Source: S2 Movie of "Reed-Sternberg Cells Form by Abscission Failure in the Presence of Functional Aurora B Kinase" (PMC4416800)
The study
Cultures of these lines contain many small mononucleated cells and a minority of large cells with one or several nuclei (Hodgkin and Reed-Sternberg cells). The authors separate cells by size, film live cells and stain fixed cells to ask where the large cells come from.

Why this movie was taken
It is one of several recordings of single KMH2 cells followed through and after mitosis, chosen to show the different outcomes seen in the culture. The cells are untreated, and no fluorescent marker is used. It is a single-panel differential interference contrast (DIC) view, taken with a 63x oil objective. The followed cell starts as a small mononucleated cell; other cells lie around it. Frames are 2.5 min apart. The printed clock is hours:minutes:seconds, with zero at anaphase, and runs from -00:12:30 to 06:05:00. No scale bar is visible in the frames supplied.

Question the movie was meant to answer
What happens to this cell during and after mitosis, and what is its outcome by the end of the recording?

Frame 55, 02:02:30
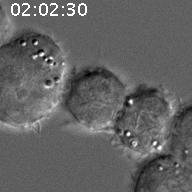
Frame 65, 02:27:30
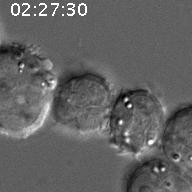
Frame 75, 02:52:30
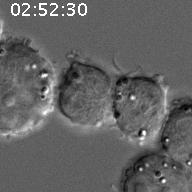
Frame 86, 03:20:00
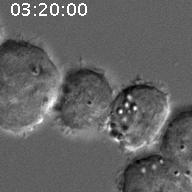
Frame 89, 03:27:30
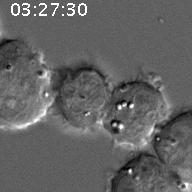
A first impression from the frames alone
Organelles face the sister for hours before re-fusion, then lie along the opening. Seen: from about 01:52:30 most visible droplets in this daughter lie on the sister-facing side, opposite a probable nuclear outline. The pattern loosens and returns despite shape changes. At 05:15:00 the droplets fill a lobe pointing at the sister, and at 05:20:00 some line up at or past the old border. Known: centrosomes and microtubules position organelles, and centrioles can move toward the intercellular bridge late in cytokinesis. Inference: a lasting sister-facing polarity could be the visible sign of a retained midbody microtubule connection and could predict re-fusion. An off-centre nucleus that merely leaves space on that side is the simpler alternative.

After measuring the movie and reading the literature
Droplets face the sister; re-fusion link unproven
In one of two sister lymphoma cells, refractile droplets sit on the side facing the other sister for hours before the pair rejoins, but a sister in a pair that never rejoins shows the same arrangement at a later time, so one such pair cannot show that it foretells rejoining.

First, what cannot be shown. No movie carries a centrosome, microtubule, bridge or lipid marker, so cause is untested, and one KMH2 fusing pair cannot establish prediction. The time-matched control also went against my own reading.

After this Hodgkin-line cell divides, its daughters sit side by side for five hours, joined by a bridge the authors arrow (Fig 1B), then merge. In one of the two daughters the refractile droplets face the sister: 60% of detections early, 80% from 01:52, and 90% in the last 1.7 hours, when all 41 frames lean that way. The other daughter, on the same bridge, shows no bias. As the neck opens, droplets lie in it and one or two cross the old border.

Does this foretell re-fusion? In the non-fusing S4 pair, the upper daughter late in the cycle faces its sister as strongly (best 3.4-hour window 0.97, versus 0.85 here), with droplets along the border, yet the cells separate (Fig 1D). So lasting polarity is not sufficient. That is one of two testable non-fusing pairs, at a later age and with broader contact; the figure falls to 0.68-0.87 when the cell centre is moved toward the sister, and ownership of border droplets is uncertain. I withdraw S1 as support: its late bias vanishes at a strict threshold and includes rim detections. In the first 5.2 hours, none of four non-fusing daughters reaches 0.8 (best 0.55). That is compatible with the first reader's idea.

What places the droplets? They lie opposite the nucleus in 15 of 15 scored frames here, and in 10 of 12 and 8 of 11 in the S4 daughters. Frame-by-frame matching beats shuffling in both S4 daughters (p=0.008 and 0.005), but not in the daughter at issue (p=0.32), where nothing moves enough to tell. Nuclei were scored by eye, unblinded, and two S4 frames point squarely the wrong way. The nuclear explanation is thus shown for S4 and inferred here.

I judge an off-centre nucleus with a chance or slowly drifting axis likeliest (about 0.6), contact-driven polarity next (0.2), and bridge microtubules possible (0.15). The bridge reading is not supported rather than disproved: the bridged sister lacks the bias, and S4's bridge state is unknown.

The source paper does not discuss droplets. The nearest paper opened, PMC3692517, shows droplets clustering at the microtubule-organising centre in other cells. What is new is one descriptive case; more bridged and separated pairs, matched for age, would be needed.

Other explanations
(a) Retained-bridge microtubules orient the organelles, foretelling re-fusion (about 0.15). For: bridge arrowed in Fig 1B at 00:35 and 05:10; bias rises to re-fusion; time-matched, 1 of 2 fusing daughters reaches 0.8 and 0 of 4 non-fusing daughters does. Against: the sister on the same bridge is unbiased; bias is weak before frame 51 although the bridge exists; late S4 reaches 0.97 without fusing. S4's bridge state is unknown, so S4 tests prediction, not the bridge as cause.
(b) Contact-driven polarity (about 0.2). For: late S4 with broad contact. Against: the main daughter also touches its cluster on the other side; the S4 lower daughter faces away from its touching sister at 3-7 h (hourly 0.18-0.00-0.00-0.16-0.22).
(c) Measurement artefact (about 0.05). Against: visible by eye, robust to threshold and centre in the main daughter.
Droplets in the neck are expected once cytoplasm holding them becomes continuous (inference).

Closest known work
Nearest opened: PMC3692517 (keyword passages): perilipin-1-coated lipid droplets cluster beside the microtubule-organising centre, dependent on microtubules; same idea that droplets can mark the centrosome side, but HEK293 cells and no sister pairs. PMC4416800 (source, opened): same pair and its re-fusion, no organelle analysis. PMC5432067 (keyword passages): states that giant cells arise from re-fusion of tethered sisters, citing Rengstl 2013; no organelle position in passages seen. PMC3870723 (Rengstl 2013): not available, unread. PMC4802043: abstract in search only, lymphocyte centrosome tethered to the nucleus, reorients to a contact. Left as new: only the descriptive, single-daughter record of sister-facing droplets before re-fusion.

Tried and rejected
WITHDRAWN: my earlier claim that an S1 daughter faces its sister for about nine hours. The overlay shows rim detections, sparse droplets and some off-centre circles; windows at 0.8 or above number 33/263, 10/262 and 0/206 at thresholds 18, 24, 30. WITHDRAWN: that the controls show equal polarity generally; it is one daughter of one pair, late. Also rejected: watershed segmentation, which merged touching cells, and energy peaks, which caught rims. S4 lower late is threshold-dependent (0.63 at 18, 0.80 at 24), so it is not used.

